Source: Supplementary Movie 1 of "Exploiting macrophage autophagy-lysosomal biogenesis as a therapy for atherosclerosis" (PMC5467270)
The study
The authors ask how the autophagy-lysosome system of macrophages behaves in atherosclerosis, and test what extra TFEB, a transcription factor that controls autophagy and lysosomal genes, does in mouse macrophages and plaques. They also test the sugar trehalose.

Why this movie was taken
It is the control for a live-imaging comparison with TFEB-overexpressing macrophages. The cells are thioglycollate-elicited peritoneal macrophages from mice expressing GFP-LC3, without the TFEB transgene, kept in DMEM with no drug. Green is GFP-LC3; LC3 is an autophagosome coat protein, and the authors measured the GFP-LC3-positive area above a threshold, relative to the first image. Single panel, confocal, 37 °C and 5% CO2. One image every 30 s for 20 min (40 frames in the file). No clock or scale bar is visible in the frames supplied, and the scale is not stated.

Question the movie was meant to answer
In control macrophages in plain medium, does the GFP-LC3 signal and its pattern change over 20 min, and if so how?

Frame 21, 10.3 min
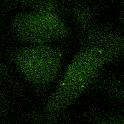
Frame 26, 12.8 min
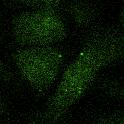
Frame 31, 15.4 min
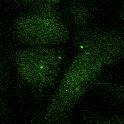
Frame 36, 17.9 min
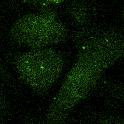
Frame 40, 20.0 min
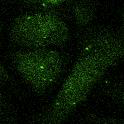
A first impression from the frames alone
An interior LC3 punctum condenses in a locally brighter zone and then stays anchored while the cell around it reshapes. The centre of the compact cell looks slightly granular and brighter at about 11.3 to 13.3 min. A sharp punctum then forms there by 13.8 min and stays within about its own width until 20.0 min. Over the same period the cell edge changes shape, the margin punctum slides away and the elongated cell's puncta move. In other cells, autophagosomes form on ER-bound sites and later collect near the centrosome. Formation in place followed by long anchoring fits an assembly site, a centrosomal tether or a stationary aggregate better than a freely moving vesicle. The early brighter zone is close to noise, so a condensation step is a guess. The anchoring and persistence are firmer.

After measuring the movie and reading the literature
One LC3 spot appears mid-cell and stays
In one untreated macrophage in one movie, a bright spot of an autophagy marker appears near the middle of the cell at about 13.8 minutes and hardly moves for the last 6 minutes, but a single optical slice cannot show whether it formed there or came into view from above or below.

What cannot be tested comes first: this is one optical slice with one label, so where the spot came from, what it is and what holds it cannot be decided.

A macrophage carrying GFP-LC3 keeps most of this protein spread through its cytoplasm; bright dots mark autophagic membranes or other LC3-rich bodies. The first reader saw one dot appear deep in the compact cell and stay put. For this 1 punctum in 1 cell the pixels agree. From 13.8 min to the end it is the brightest interior spot in 13 of 13 frames, 4.6 to 10.5 times above local scatter. Its position varies by about 0.4 px, roughly 0.14 um by the authors' scale bar; simulated dots vary by 0.22 px.

The rest is weaker. The cell edge shifts by only 1.25 px on average. Margin puncta also sit nearly still for minutes: one stays put through frame 32 before sliding, with its site 85% occupied over 13 frames. So the contrast between an anchored interior dot and roaming neighbours is one of degree. Formation in place is not shown. The earlier central brightening only marginally exceeds its previous maximum (19.9-22.4 against 19.1), lies 2 to 3 px off the final site, and nearly halves in frame 26 before the sharp dot appears. Width falls without a detectable change in total signal, but the errors are too large to test conservation. A second bright zone stayed diffuse at its centre. Arrival from another plane fits at least as well; fine detail over the field also increases late, which may be focus or more puncta.

The dot is near the deepest point of the cell outline. A centrosomal tether is therefore possible, but unmarked and untested.

In four other movies 0 of 45 long tracks is as tight, using a cut-off chosen after seeing this spot. A looser measure finds sites 92% occupied in 2 of 4 movies.

The paper prints this movie as Supplementary Fig. 2b, with the dot visible but unmarked, and plots thresholded area only. The nearest opened paper states that LC3 puncta can persist about 30 min; another shows autophagy particles assembling on ER. What is left as new is only the measured confinement of one punctum for six minutes.

Verdict: a real, confined LC3 punctum, single example, origin and tether unknown; low interest. A fast z-stack with ER, WIPI2 and centrosome markers would settle it.

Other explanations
How it appeared:
1. Entry from another plane, or lateral arrival (about 0.5). For: early signal is broad, dim, 2-3 px off-site, fades in frame 26, then sharpens; fine-detail ratio over the field rises from 0.28-0.30 to 0.31-0.36 from frame 24 on, which could be a focus shift or simply more puncta; new bright material enters at the top edge. Against: cell edge gradient steady at 4.4-5.2.
2. Recruitment in place (about 0.4). For: fitted peak rises about 3.5-fold near one place, frames 23-25 to 31-32. Against: the off-site wandering.
3. Condensation of a bright zone (about 0.1). For: width falls with no detectable change in integral. Against: errors are 30-50% or more, so conservation is untested; a second zone at about (28,66), similarly bright, stays diffuse to frame 40, though a separate spot appears 4-5 px away in frame 34. So 0 of 1 comparison zones condensed at its centre.
What holds it (for confinement, in the same 1 punctum):
4. Centrosome tether (about 0.25). For: central position. Against: no marker, nucleus unresolved, convergence of other puncta not tested.
5. Static aggregate or LC3 inclusion (about 0.15). For: immobility. Against: sharp within about a minute; p62 not imaged live.
6. Simple confinement in crowded cytoplasm or on ER (about 0.6, inference).
Noise or compression artefact (below 0.02): excluded by 13 consecutive frames and by the authors' separately rendered montage.

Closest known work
PMC7138195 (opened, passages) is the nearest: LC3 puncta can persist about 30 min, ATG13 at the omegasome about 3 min. Same: a long-lived LC3 spot is expected. Differs: about mitosis, not macrophages, no mobility measure in the passages read. PMC4987534 (opened, passages): ULK-complex/ATG13 particles assemble on ER with ATG9 vesicles. Same: autophagy puncta arising at ER sites. Differs: early markers with ER imaged; here LC3 alone. Left as new: only the measured 6-min confinement of one LC3 punctum in one resting macrophage. Not opened: PMC6625982 (LC3 structures in autophagy-deficient cells) and PMC3785417 (aggresomes at the microtubule organising centre), abstracts only. PMC2518708 could not be opened. Classical work on autophagosomes gathering near the centrosome is from memory and was not found.

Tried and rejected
Signal conservation: integrals too uncertain. Precursor specificity: the other bright zone did not condense at its centre. Whole-field registration as drift check: gives -9 px in y by the end although the compact cell's outline stays in place, so it reflects cell movement and was not used. Cell-frame motion: SD 0.40 and 0.62 px, no tighter than in the image frame. Rarity across movies: strict tracking says unique, site occupancy finds near matches. Interior-versus-margin contrast: weakened, because margin puncta also pause. Not tested: traffic converging on the spot; noise floor of the edge-shift measure.

